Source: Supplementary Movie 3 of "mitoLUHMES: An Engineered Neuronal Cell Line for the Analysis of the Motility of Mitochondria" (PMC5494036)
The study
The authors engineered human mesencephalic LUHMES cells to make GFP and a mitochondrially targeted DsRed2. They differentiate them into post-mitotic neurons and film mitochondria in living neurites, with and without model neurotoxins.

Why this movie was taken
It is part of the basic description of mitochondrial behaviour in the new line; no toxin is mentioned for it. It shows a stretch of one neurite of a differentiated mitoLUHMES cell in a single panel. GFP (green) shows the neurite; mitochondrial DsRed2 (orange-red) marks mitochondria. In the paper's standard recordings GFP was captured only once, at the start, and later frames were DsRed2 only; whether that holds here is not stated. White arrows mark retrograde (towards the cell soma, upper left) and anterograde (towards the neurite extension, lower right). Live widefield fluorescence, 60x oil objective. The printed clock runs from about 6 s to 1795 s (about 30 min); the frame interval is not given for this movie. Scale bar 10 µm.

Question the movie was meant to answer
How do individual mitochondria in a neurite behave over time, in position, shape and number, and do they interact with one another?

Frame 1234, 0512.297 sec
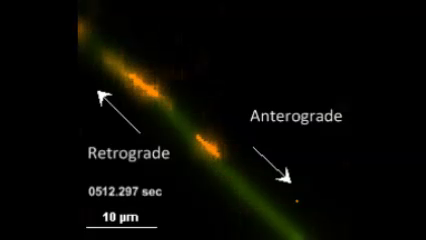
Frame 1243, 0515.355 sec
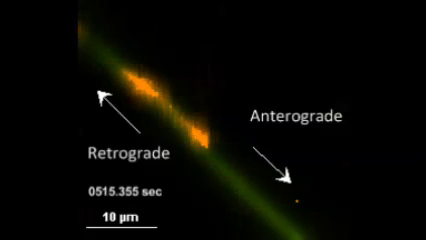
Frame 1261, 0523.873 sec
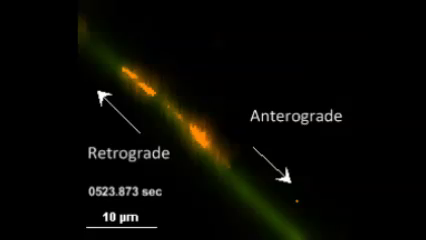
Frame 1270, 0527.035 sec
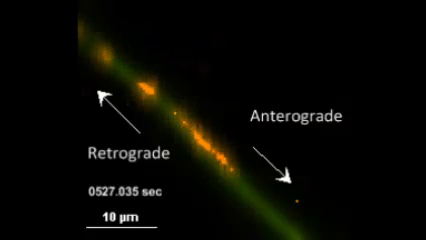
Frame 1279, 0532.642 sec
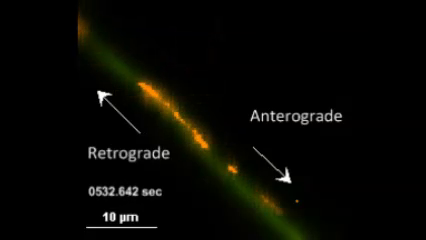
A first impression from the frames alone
A thin beaded DsRed2 strand appears between the residents and fills in to a chain without a clear arriving organelle. Seen: at 512 s faint signal extends past the inner resident. At 515 s it bridges to the outer group. At 524-527 s only isolated dots remain along that line, and by 533-541 s a thin, nearly continuous profile joins both sites. No whole mitochondrion is clearly seen entering to supply it. Inference: a motor-driven organelle passing at these seconds may have pulled a thin matrix tubule from a resident, which later filled with DsRed2. Thin mitochondrial tubules pulled along microtubules are known in other cells. Alternatives are a blurred, thin mitochondrion coming into focus, or display thresholding that breaks a dim profile into dots.

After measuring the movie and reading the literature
Passing mitochondria leave a segment between parked ones
In one event in one human neuron process, at least two travelling mitochondria met at two parked ones, and after the traffic cleared a new segment of ordinary brightness stayed between the parked pair for about 90 seconds, probably left by a traveller that split.

The question was whether a thin, beaded strand of matrix marker grew between two parked mitochondria with nothing arriving to supply it. A bridge does appear, but suppliers are visible. Fusion, depth and motion between the 3 s samples cannot be tested here.

Straightening the neurite into a kymograph shows a collision. From about 503 s a short mitochondrion approaches from the distal side at 1.6 µm/s; a long, out-of-focus one comes from the soma side, its trailing end at 0.93 µm/s. They overlap at the residents at 512-521 s, so a still-frame reader sees only a vague bridge. Afterwards one piece leaves towards the soma and another distally, a small satellite remains, and the gap stays lit.

The signal budget argues against a tubule pulled from a resident. The gap rises from 11 to 266 units, while the inner resident is unchanged (186 to 179), the outer gains (97 to 169) and the field rises from 428 to 776. The segment is about as bright per micrometre as the residents, and its beads do not keep their places. Clipping and compression make these values approximate. In the whole movie the gap lit up 20 times and stayed lit once. The segment lasts about 90 s, then splits, mostly enlarging the inner mitochondrion.

How the segment was left is less certain. At 529-533 s a front piece separates and speeds up from 0.58 to 1.98 µm/s while the rear edge closes on the inner resident, as a stretched body that broke would do. Several measurements weaken this: other movers accelerate in the same stretch; signal also rises at the inner resident in that step; and the apparent lengths exceed the paper's longest control anterograde mitochondrion, about 7.2 µm, so bodies probably overlapped. Refocusing may contribute.

Movie 2 has a partly similar event: an elongated mitochondrion splits, the front leaves and a rod stays. No movie of the five opened repeats the full event, and Movie 1 is untestable.

The paper labels this movie fission and fusion and says moving mitochondria often stop at stationary ones and then speed up or reverse. It does not describe this event, and none of the five figures viewed shows it. The nearest opened paper, on fly axons, validated by bleaching that passing mitochondria hand marker to stationary ones (PMC4705540). What remains new is one event's geometry. Full-rate frames, or bleaching a resident before a collision, would decide.

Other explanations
1. Thin matrix tubule pulled from a resident and later filled (first reader), about 7%. For: visible bridge and fill-in. Against: arrivals supply the signal, neither resident lost measurable signal, segment is as bright per µm as a resident. Clipping could hide a modest loss.
2. A whole mitochondrion parked and came into focus, no fission of it, about 15%. For: A was out of focus, and total signal rose during fill-in. Against: a front piece and a satellite separate, though these could be other overlapped organelles.
3. R or S rather than A as main donor: about 25%, within the delivery model. R is 167-237 in and about 124-159 out, so R alone does not supply 255; S (about 100 units) disappears as a separate body and cannot be excluded as a contributor.
4. Pure display/threshold artefact, about 3%: explains bead flicker, not a 25-fold gain lasting 90 s.

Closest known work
Nearest: PMC4705540 (opened), Drosophila axons: 27 of 35 fusion/fission events were between stationary and moving mitochondria, with significant size changes; 23 recovery events after bleaching coincided with passing mitochondria (17 combined fusion and fission). Same: passing mitochondria deliver matrix marker to residents. Left as new: only the geometry of this one event, a segment spanning two residents for about 90 s; not described in the parts read.
PMC10998583 (opened by passages): force draws a thin tubule that breaks or retracts. Same: stretching then fission or retraction. Differs: cell lines, thin tail.
PMC7478960 (opened by passages): KIF5B-driven thin tubules in Cos-7, the first reader's idea. Differs: our segment is not measurably thin.
PMC8216566 and PMC6513570: abstracts only.

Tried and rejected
Bead tracking as a sign of a pearled tubule: beads do not persist. Width test for thinness: uninformative near the blur limit. Filling from residents: inner unchanged, outer up. Speed-up as proof of recoil: rejected, other movers do the same there. Signal balance in the recoil step: ambiguous. Intermediate frames: unavailable. Movie 2 kymograph: path crosses the printed arrow, so frames were read by eye. Movie 1: too dense.

